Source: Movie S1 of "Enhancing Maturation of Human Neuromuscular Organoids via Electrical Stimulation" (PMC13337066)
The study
The authors grow three-dimensional organoids containing spinal cord neurons and skeletal muscle from human induced pluripotent stem cells, give them electrical pulses in culture, and test what this does to their structure and function.

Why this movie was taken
It is part of choosing the pulse settings, for which a range of frequencies, pulse widths and voltages was screened on day 65 organoids. It shows several whole day 65 organoids of the WTC-11 line, in which the muscle protein titin carries mEGFP, in one field during pulse stimulation. The view appears to be transmitted light, so the GFP tag is not what is seen. The legend gives the pulses as 10 V, 10 ms, 1 Hz; the main text cites this movie for 0.5 Hz, so the frequency is uncertain. Single panel, no clock; frame interval and pulse start and stop times are not given. Many frames are repeats. Scale bar 1 mm.

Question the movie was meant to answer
How, if at all, do the organoids respond while pulses are delivered, and how do responses compare over time and between organoids?

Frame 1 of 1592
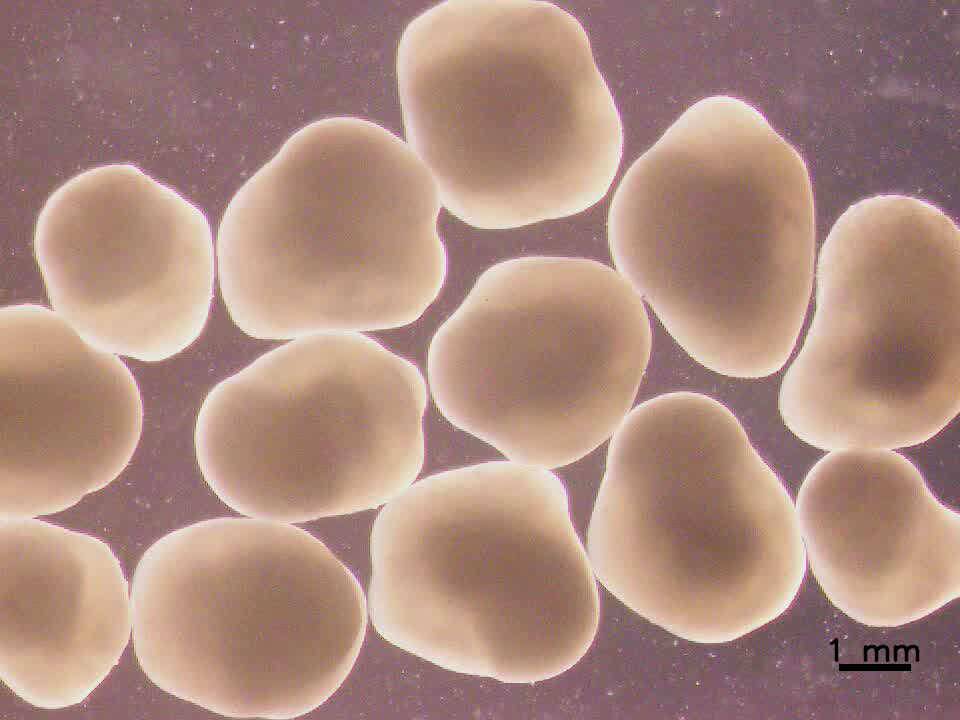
Each of these thirteen or so organoids is a small human neuromuscular tissue, in which spinal cord neurons and skeletal muscle fibres have grown from the same stem cells. Normally a motor neuron fires, releases acetylcholine at its junction with a fibre and depolarises the fibre membrane. Calcium then leaves the sarcoplasmic reticulum, and myosin pulls on actin in sarcomeres, where titin acts as a spring and scaffold. A field pulse can enter this chain by exciting motor axons or by depolarising fibres directly. A 10 ms pulse is long enough that either is plausible, and transmitted light cannot separate them. The experiment asks whether pulses produce contraction, whether it follows each pulse, and whether organoids respond alike.

At day 65 the organoids are intact and compact, mostly about 2.5 to 3.5 mm across and the longest almost 4 mm, with smooth, unbroken margins. Their thick centres pass less light than their rims; in the organoid at the far right, one especially dark patch probably marks denser or thicker tissue, but neural and muscle regions cannot be told apart here. Their lobed, unequal shapes suggest that muscle amount and fibre direction also differ. One still frame cannot show whether muscle is resting or shortened. Several organoids touch, so a contracting one could push a passive neighbour.

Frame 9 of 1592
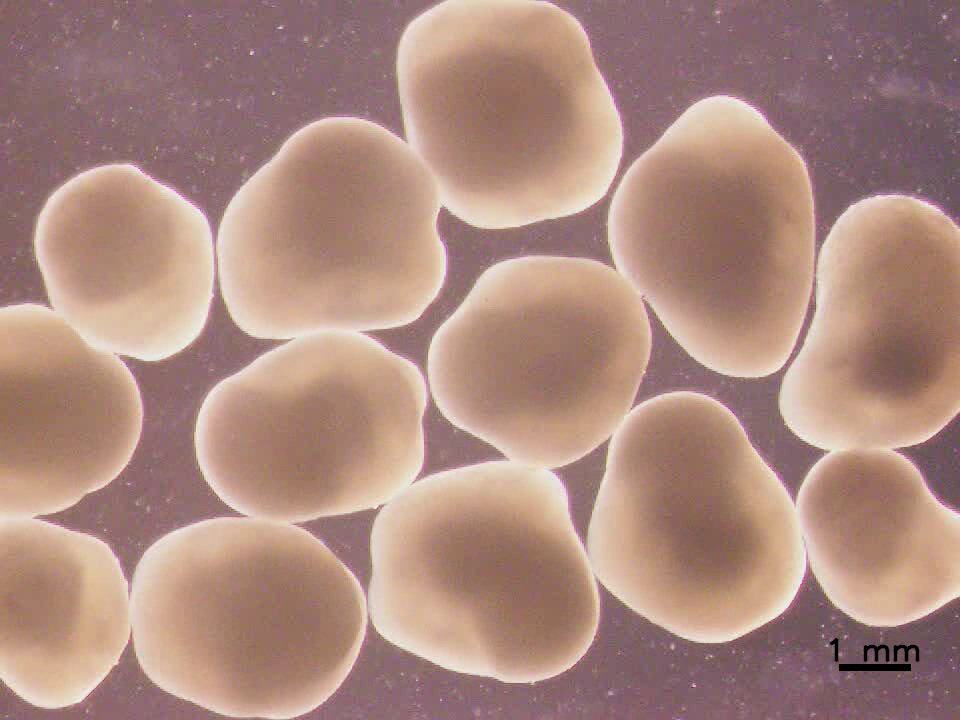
The organoids stay mechanically quiet over this short stretch: no margin pulls inward, no lobe shortens, and the contacts between neighbours neither open nor tighten. Whatever muscle they contain is therefore not producing a visible synchronous twitch or slow shortening, and there is no sign of strong spontaneous beating. This gives a resting shape against which later movement can be judged.

It does not show that the tissue is unresponsive. Pulses may not have started, or these few distinct images may fall between pulses. Weak or scattered fibre activity could also be absorbed by the surrounding passive tissue without moving the outline, and motor neurons could fire without any sign in transmitted light. In organoids about 3 mm across, a twitch in a small muscle region would have a lot of tissue to move.

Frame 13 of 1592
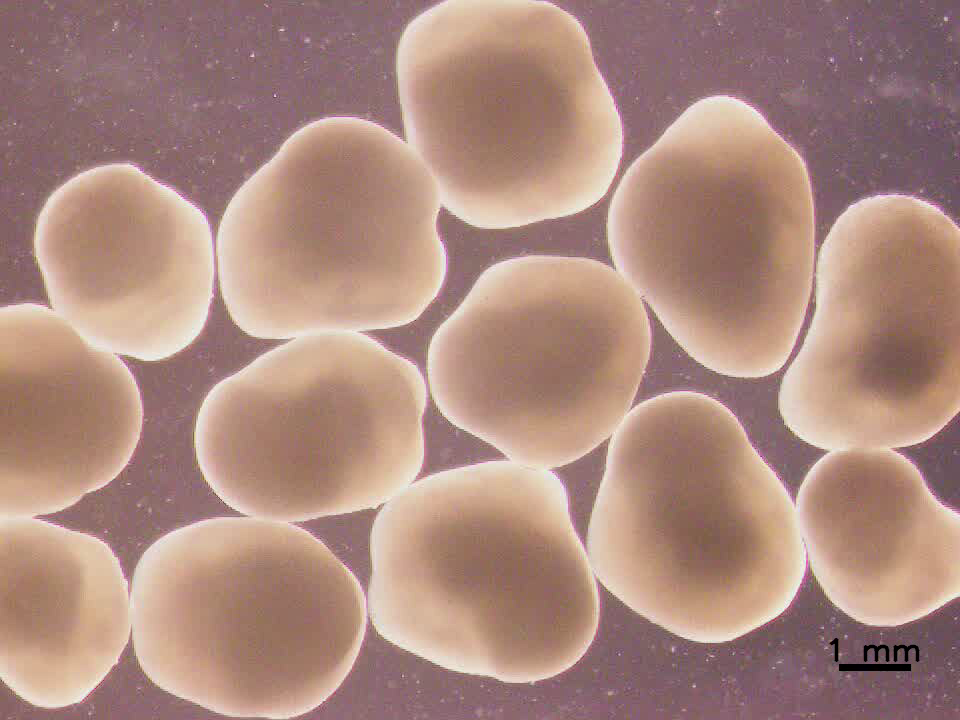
The organoids remain at rest: each keeps its outline, and the narrow gap between the two at the right neither closes nor widens, as it should if muscle in either one shortened along or across that border. The dense patch in the far-right organoid also stays in place, so there is no sign of internal tissue being dragged without the margin moving.

This extends the quiet baseline only slightly. Because many frames are repeats, these four frame numbers may hold only about one new image. A skeletal muscle twitch in other preparations typically rises and relaxes within a few hundred milliseconds, and pulses here come only every one or two seconds, so the gap between two pulses could look just like this. The stillness cannot yet tell an unstimulated organoid from a relaxed one or one that does not respond.

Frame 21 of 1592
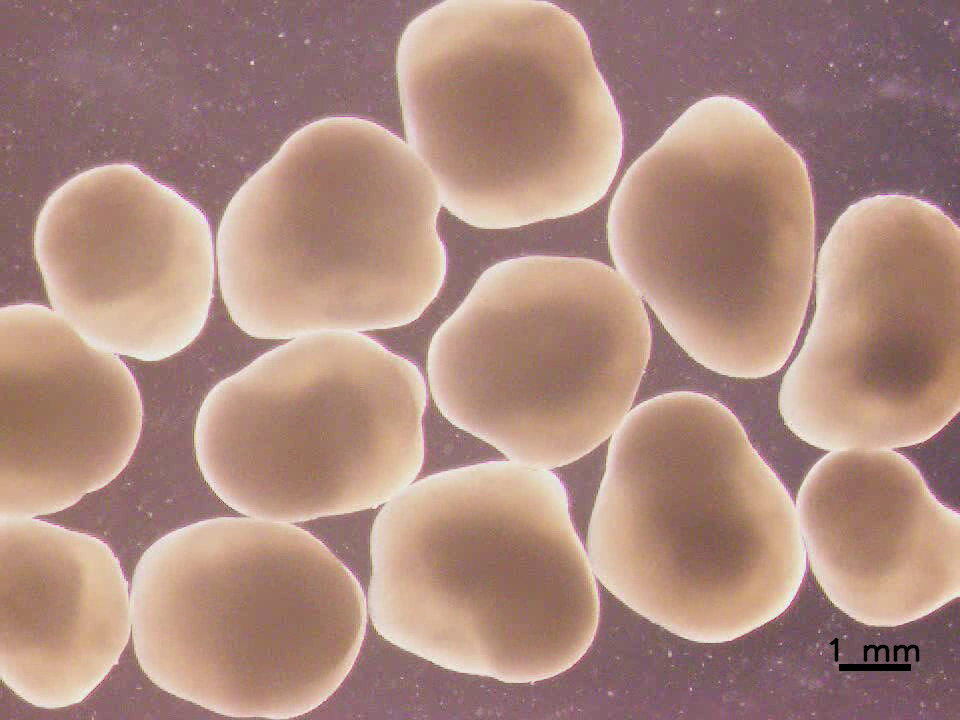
The organoids stay at rest, with no visible twitch and no slow change in muscle tone. The tapered organoid and its far-right neighbour keep the same outlines and the same narrow gap, and the dense patch is not dragged towards either margin.

In other work, neuromuscular organoids of this kind can contract spontaneously when their own spinal circuits drive motor neurons, and blocking acetylcholine receptors stops it. Nothing here shows such network-driven contraction, so if movement appears later, it will stand out against a quiet baseline. The span is still only a few distinct images, though, so infrequent spontaneous bursts cannot be excluded. Nor can the stillness show whether pulses have begun: excitable muscle relaxed between pulses and muscle not yet stimulated would look the same.

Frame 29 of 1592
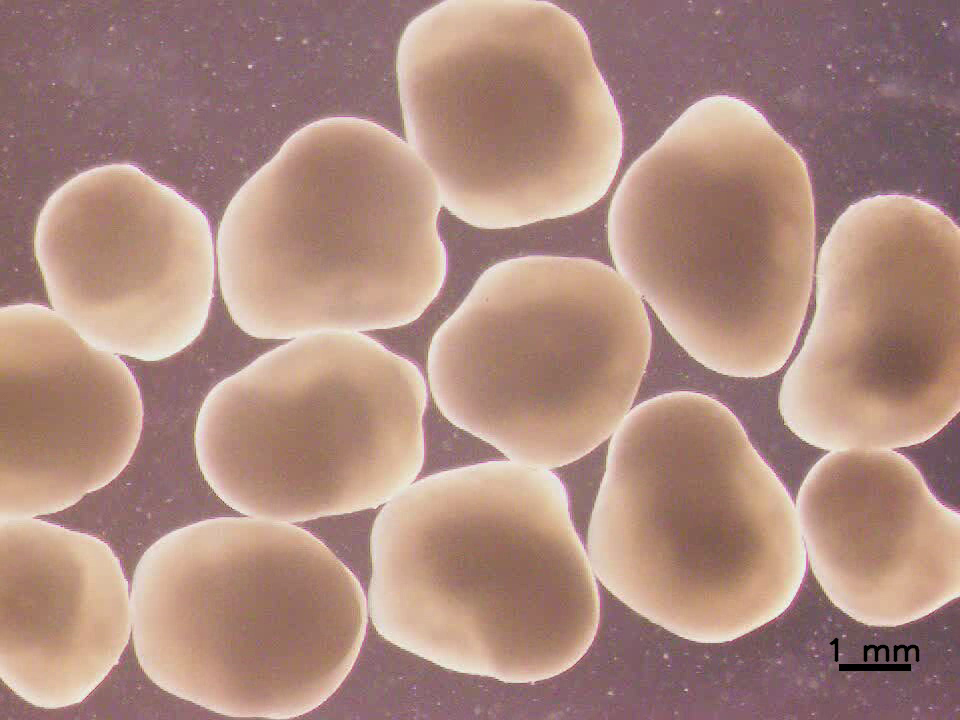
The organoids are still at rest, with no twitch and no gradual rise in muscle tone. The tapered organoid keeps its length and its narrow gap to the far-right neighbour, and that neighbour's waist neither deepens nor flattens. Small changes in the sharpness of its dense patch come without any movement of the margin, so they are more likely image compression than tissue movement.

The stillness does set a rough limit. At this scale, a margin moving by about 30 micrometres should be noticeable, which is around 1% of a typical organoid's width, so any whole-organoid shortening in the sampled images is probably smaller than that. Sarcomeres deep inside could still shorten locally if the fibres are few, point in different directions, or pull against soft neural tissue. With only a couple of new images, a brief twitch could also have been missed, so this remains a baseline and not evidence of failure to respond.

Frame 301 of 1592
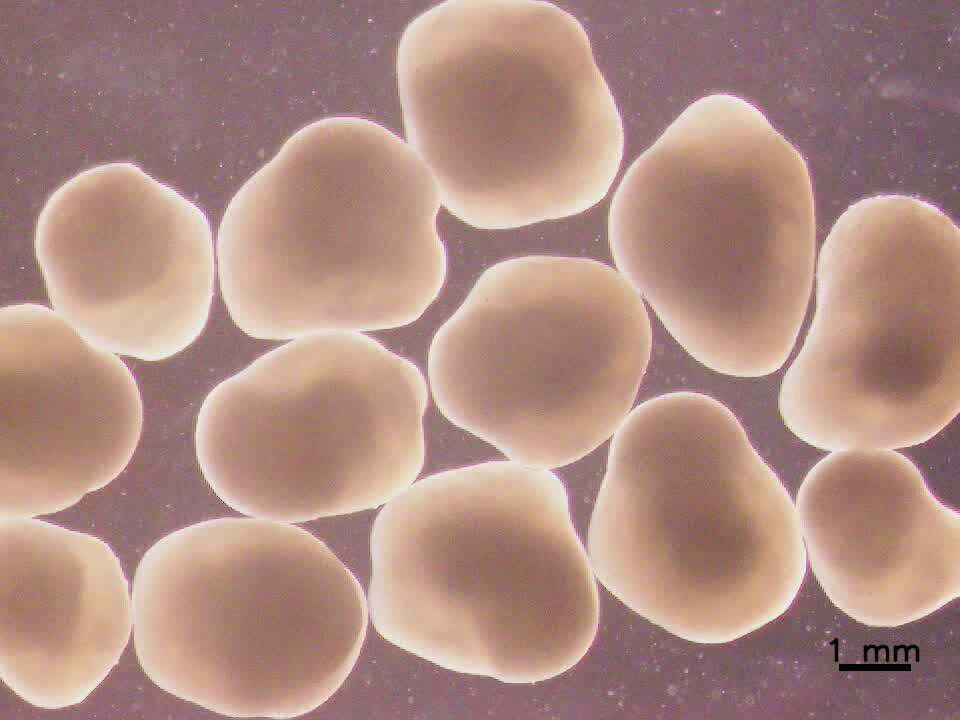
The organoids contract for the first time in this stretch. They stay quiet until about frame 274, with margins steady to roughly 5 micrometres; then nearly all of them move together within a few frames. The tapered organoid's tip shifts by about 45 micrometres, the lower margin of the lobed organoid in the bottom row bulges by about 40, the oval organoid's free margin by about 30, and the far-right organoid's upper margin draws in by about 20. The opposite margin of the oval organoid hardly moves, so its own tissue is deforming and not just being carried along.

The quick rise, complete in under ten frames, and the slower fall over the next 15 or so fit a skeletal muscle twitch: calcium release and myosin force build fast, while calcium reuptake and elastic recoil take longer. Because separate organoids start together yet move in different directions, a shared electrical trigger is far likelier than each spinal circuit firing by chance, or than camera shake. It probably marks the first pulse.

By frame 301 the oval and far-right organoids are back near rest, but the tapered one still sits about 20 micrometres off, so it is incompletely relaxed or has settled in a new place. Margins remain intact. One twitch cannot show whether axons or fibres were excited.

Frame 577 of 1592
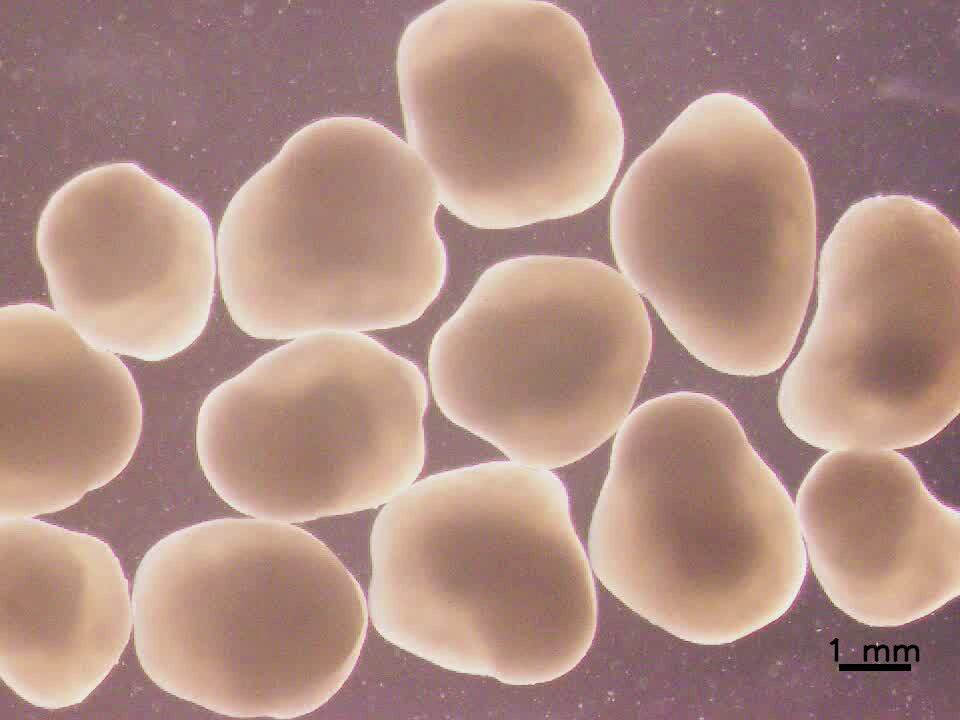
The organoids' muscle now twitches rhythmically: eleven more contractions follow between frames 301 and 577, one about every 26 frames, with no beat missed. The organoids rise together within one or two distinct images and relax over most of the gap before the next beat. Such strict timing across separate tissues fits one twitch per electrical pulse and not spontaneous bursts, although pulse times are not shown.

The organoids do not move alike. The lobed organoid in the bottom row bends most, by about 30 micrometres: its lower margin bulges while its upper side margin draws in. The oval organoid's free margin moves by 20 to 30 micrometres while its opposite margin stays within about 3, so fibres are probably concentrated near one side. The tapered and far-right organoids mostly shift or rock, in opposite directions, and the central and topmost ones move only about 5 to 10 micrometres, where a push from a neighbour cannot be excluded. A field pushing passive tissue should move them all alike, so local contraction fits better.

The first twitch is the largest, and movement then declines over the next several beats, as early fatigue or reduced calcium release would give. Twitches stay separate, as engineered human muscle also shows at 1 Hz (PMC11464147). The resting position of the tapered organoid remains about 20 to 30 micrometres off its baseline, from residual tone or passive resettling.

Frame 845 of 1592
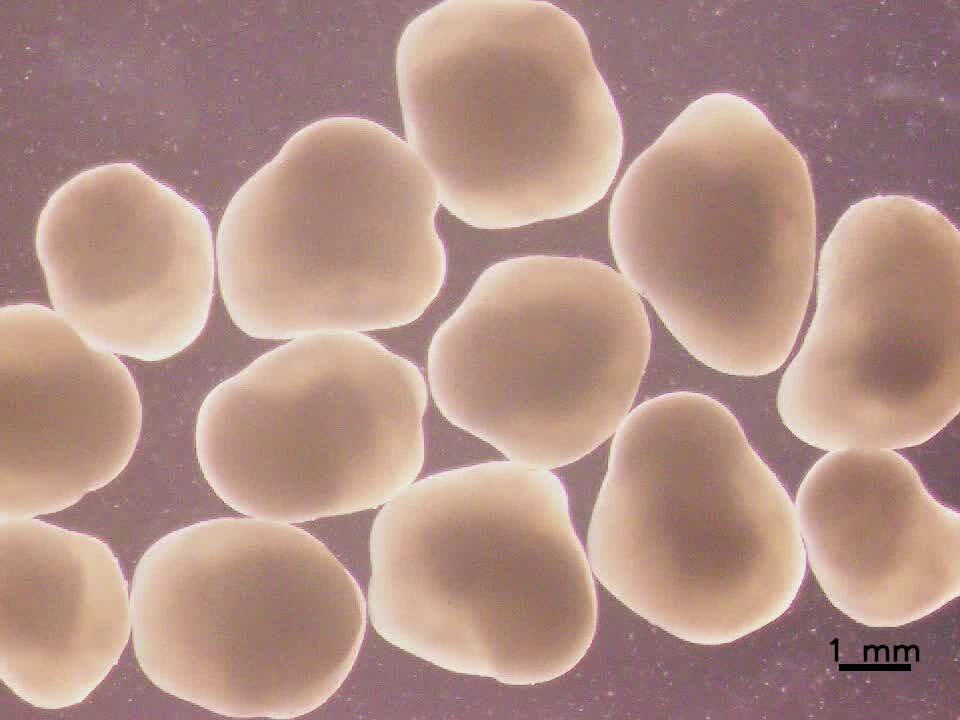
The organoids keep twitching in step, with ten more contractions up to frame 845, still one every 26 frames or so and none missed. Muscle membranes and calcium stores are therefore recovering between beats well enough for each excitation to work.

The movements are smaller than at first but have largely levelled off. The tapered organoid's tip now shifts by about 13 micrometres per beat, the oval organoid's free margin by about 24, and the lobed bottom-row organoid's lower margin by about 26. Each organoid keeps its own pattern of moving and still margins, which suggests that the same fibres are recruited each time and that fibre position and direction set how each tissue bends. The decline could mean some fibres are tiring, or that tissue has settled into a position where the same force moves the margin less.

Between beats the lobed organoid rests a little further into its contracted bend than before, by several micrometres. That could be slight residual tone or slow viscoelastic yielding. At frame 845 the organoids are late in the relaxation from one twitch, which is why they look close to rest. Margins stay smooth, with no gross sign of damage.

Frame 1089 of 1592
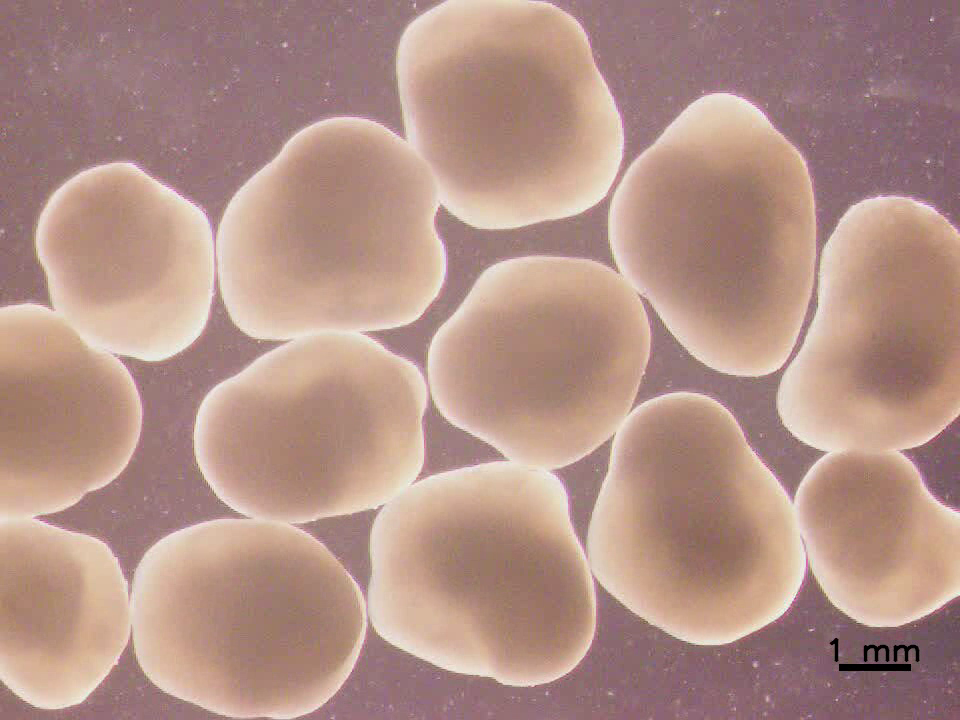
The organoids continue to twitch together, nine more times before frame 1089, at the unchanged spacing of about 26 frames. No beat drops out, so excitation still reaches the muscle reliably, and frame 1089 catches the tissue just as the next twitch is beginning.

The organoids now differ in how well they hold their movement. The lobed bottom-row organoid and the oval one still bend by about 20 micrometres or a little more per beat, and the small organoid touching the far-right one keeps its early size. The far-right organoid's upper margin has faded to well under half of its first movement, while its relaxed position sits about 15 micrometres inward of the original baseline. Partial fatigue with incomplete relaxation would explain both, but so would a slow tilt of the organoid that turns its moving side out of the image plane.

Most organoids also creep together by roughly 10 micrometres. A shared creep is more likely to be passive drift than muscle tone. Margins show no swelling or rupture.

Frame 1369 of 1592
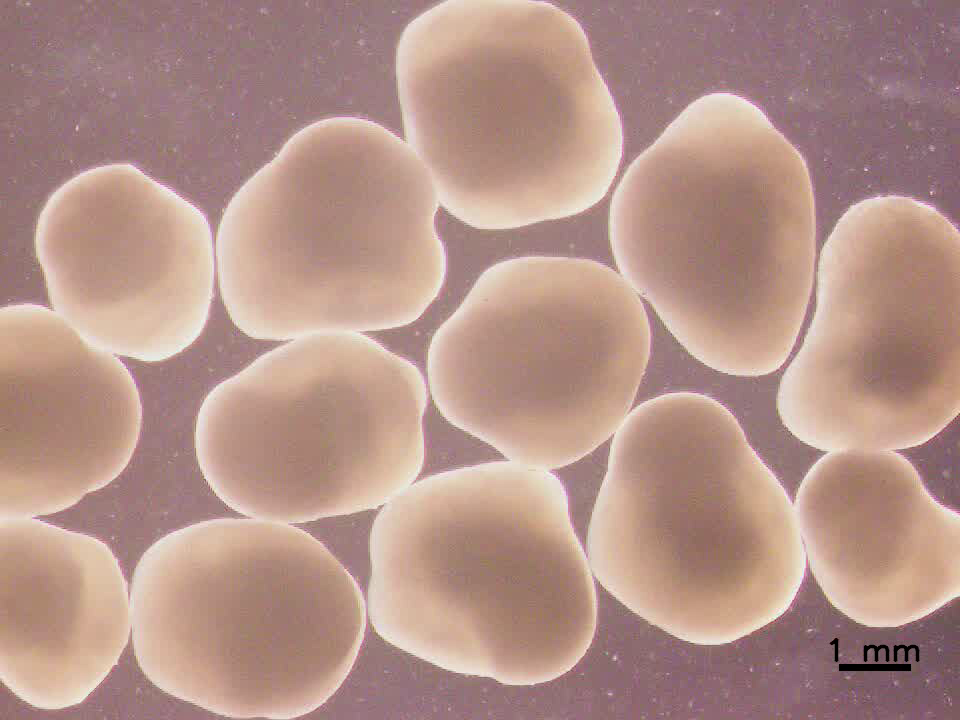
The organoids twitch about eleven more times over this interval, still every 26 frames and still all together. Movement has reached a near-plateau, so after an early decline the muscle is sustaining roughly the same response beat after beat, as expected when low-frequency pulses leave time to pump calcium back and restore membrane potential.

The oval organoid's free margin bulges and recovers by about 20 micrometres each time while its opposite margin moves by less than 2. That fits fibres acting near one side of the tissue and is too local for group drift. The small rounded organoid near it shifts by about 15 micrometres in the same rhythm, and the lobed bottom-row organoid bends by 20 to 25. The topmost, central and lower corner organoids stay weak, below about 10 micrometres. They may hold less muscle, have opposing fibre directions or be pinned by neighbours, and outlines alone cannot separate these.

At frame 1369 the organoids are relaxing, so the resting appearance of this image hides a recent twitch. The uniform timing shows shared triggering, but it cannot say whether pulses reach fibres directly or through motor axons.

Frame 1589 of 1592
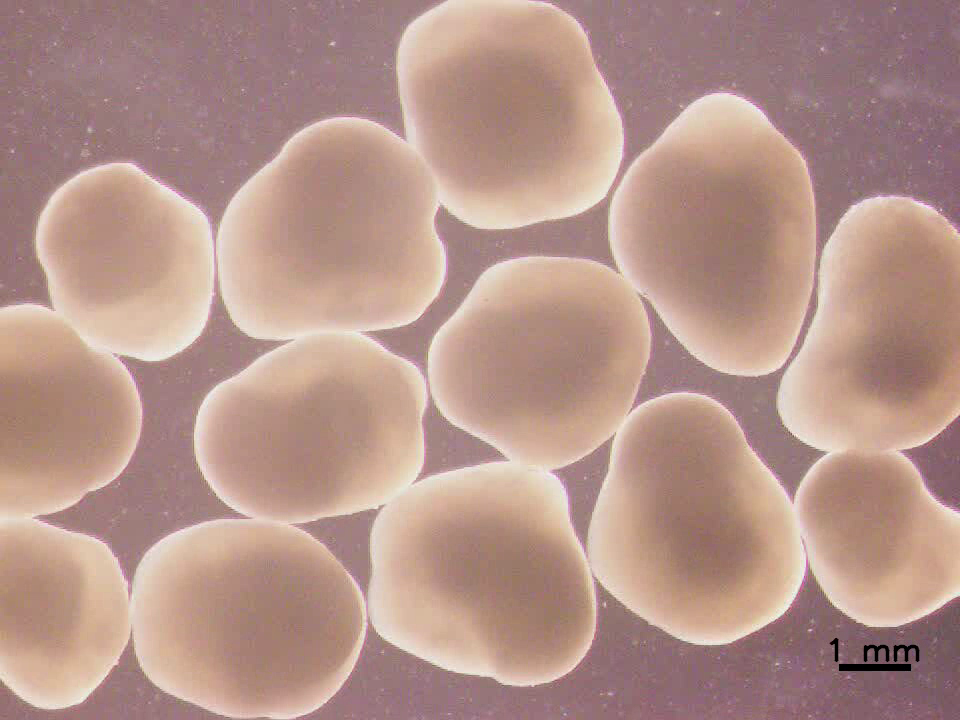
The organoids go on twitching to the end of the movie, nine more times, with the last contraction just rising at frame 1589. That makes 51 twitches in all since the first, spaced about 26 frames apart with no beat missed, so the muscle stays excitable throughout.

The response now is nearly the same as over the previous interval. The lobed bottom-row organoid still bends by over 20 micrometres and the oval organoid's free margin by about 20. In most organoids the movement is roughly a third smaller than in the first few beats after onset, with most of that loss early. The small organoid touching the far-right one shows almost no decline, so the loss is not uniform. Mild fatigue in some fibres is plausible, as is a change in tissue position.

Several organoids rest 10 to 30 micrometres from where they began, but none shows large contracture, swelling or a broken margin. The tissue therefore tolerates this run of pulses without gross injury. The movie ends with twitching still under way, so it does not show whether the rhythm would stop, or the resting shape recover, when pulses stop. It also cannot show how much of the drive passes through neuromuscular junctions.

